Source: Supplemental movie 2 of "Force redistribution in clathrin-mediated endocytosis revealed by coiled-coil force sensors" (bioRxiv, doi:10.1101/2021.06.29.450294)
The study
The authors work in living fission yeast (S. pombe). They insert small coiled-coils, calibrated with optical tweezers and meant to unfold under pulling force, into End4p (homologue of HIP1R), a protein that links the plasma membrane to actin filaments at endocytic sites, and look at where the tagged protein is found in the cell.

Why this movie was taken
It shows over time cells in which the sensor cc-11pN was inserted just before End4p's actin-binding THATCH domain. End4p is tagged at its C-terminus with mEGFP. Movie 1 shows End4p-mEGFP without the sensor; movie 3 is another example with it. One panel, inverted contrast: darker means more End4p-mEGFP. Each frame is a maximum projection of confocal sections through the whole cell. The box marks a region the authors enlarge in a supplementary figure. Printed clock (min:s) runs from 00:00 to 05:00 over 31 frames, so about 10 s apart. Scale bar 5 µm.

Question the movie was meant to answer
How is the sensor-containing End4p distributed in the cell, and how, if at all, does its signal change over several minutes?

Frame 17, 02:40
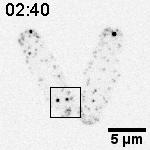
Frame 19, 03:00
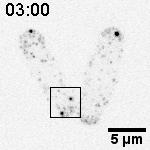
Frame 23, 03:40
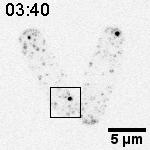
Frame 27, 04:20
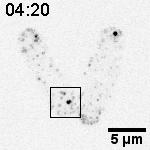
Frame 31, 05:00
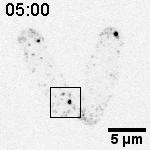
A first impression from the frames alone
Two separate End4p assemblies become one lasting body after earlier contacts that did not hold. Seen: the two assemblies came within about 0.6 µm at 02:00 and 1.2 µm at 02:40 and parted each time. At 03:30 they touched (about 0.4 µm), and from 03:40 to 05:00 only one larger focus remained, with about the pair's combined signal. Known: ordinary endocytic patches are separate coats that disassemble and are not expected to fuse into a lasting larger one. Inference: these are self-adhering protein bodies, condensates or soft aggregates. The two earlier failures could mean sticking needs true contact, a long enough dwell or a surface change, or simply that those approaches missed in depth.

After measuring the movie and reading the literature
Two End4p protein blobs meet and become one
In one yeast cell carrying a force-sensor version of an endocytic protein, two bright protein blobs came near each other three times and on the third stayed together as one larger blob, an event the authors themselves show and label as fusion.

What could not be tested comes first: the movie has no depth information, clips the bright cores, and offers no way to see contents mix. It cannot tell a liquid merger from firm sticking.

When a coiled-coil force sensor is placed before End4p's actin-binding domain, large lasting bodies appear among the short-lived endocytic patches. In one cell, one pair of these bodies came close three times and joined once. They passed at 0.60 µm (02:00) and 1.23 µm (02:40), parted to about 2.2 µm, touched at 0.41 µm (03:30), and were a single spot in all nine later frames.

Two tests support a real joining. A simulation using the movie's own clipping predicts an area of 14.5 pixels and an aperture signal of 3,994 if the bodies add, and 9.7 and 2,976 if they merely lie over each other in different sections; the movie gives 14.1 and 3,990. Independent walkers with the measured steps would stay together that long with a chance near 0.00004.

Some measurements go the other way. The raw clipped signal is only 0.7 of the two parts. A stacked pair held 0.26 µm apart would also fit the brightness. The joined spot looks lobed in three of nine frames, though a single control body varies as much. In movie 3 a spot that looks single becomes two in the next frame.

Movie 3 contains one further join, a small body docking on a large one at the lower edge. No rate can be given, because movie 3 was not fully tracked. Movie 1, without the sensor, shows no lasting large body by eye, but its bleaching patches were not tracked.

The idea that earlier contacts 'did not hold' is unproven. Those distances exceed this pair's touching distance and the mean spot size, so near misses are simplest, though some bodies reach 0.9 µm.

The event is not new. The text reports fusion and fission, Fig. 1h marks this fusion with an arrow, and Fig. S2b shows the whole sequence including both near passes. Outside this paper, Ede1 condensates in budding yeast are reported to fuse and split, with stronger tests of fluidity (PMC9064294), and Sla2 forms condensates in vitro (PMC13615978).

What is left is small: the distances, one join in three approaches for one pair, and the signal check. Unclipped stacks at one-second intervals, with one body photoconverted, would separate coalescence from sticking.

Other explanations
1) Two bodies one above the other, no contact: 0.04. For: z is hidden, and a pair held 0.26 µm apart would fit the brightness. Against: the walker test and the co-located maximum prediction (9.7 px, 2,976) fail.
2) Joined but not coalesced pair (gel-like): about 0.33, included in the 0.93. For: lobed frames, two-Gaussian fits at 25 and 27. Against: 25's two-component fit is worse than one Gaussian (240 against 206), control bodies give similar shapes and spurious pairs.
3) One body fades while the other grows: 0.03. Against: touching pair resolved one frame earlier.
4) Overlapping ordinary patches: below 0.01. Both bodies are seen from 00:00 to 03:20, against under 50 s for patches.

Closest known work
Nearest is the source preprint 10.1101/2021.06.29.450294 (opened): same event, same frames, same reading. Nearest other paper: PMC9064294, Ede1 condensates in budding yeast (opened): long-lived endocytic condensates with apparent fusion and fission (its Fig. 1C), plus bleaching and hexanediol tests; different protein, no force sensor. PMC13615978, Ent5 and Sla2 (opened): Sla2, the End4p homologue, forms condensates in vitro; droplet fusion is described for Ent5. Abstracts only, not opened: PMC13261776 (coiled-coil condensates) and PMC11788481 (sticker-dependent arrest of coalescence, simulation). Left as new: only the distances, the 1-in-3 approach count for one pair, and the added-signal check.

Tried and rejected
Two-Gaussian fits to decide if the joined spot is still a pair: rejected, single control bodies give spurious second components 0.1-0.75 µm away. Elongation as evidence for slow coalescence: rejected, control body overlaps. Exact conservation of signal: not decidable with clipping; replaced by the sum-versus-maximum simulation. First blob detection caught the printed box; redone with it masked. Movie 3 frame 7 is missing from the a check list because of my lower position cut-off; the body is visible in a check. Movie 1 as a tracked negative control: not achieved.

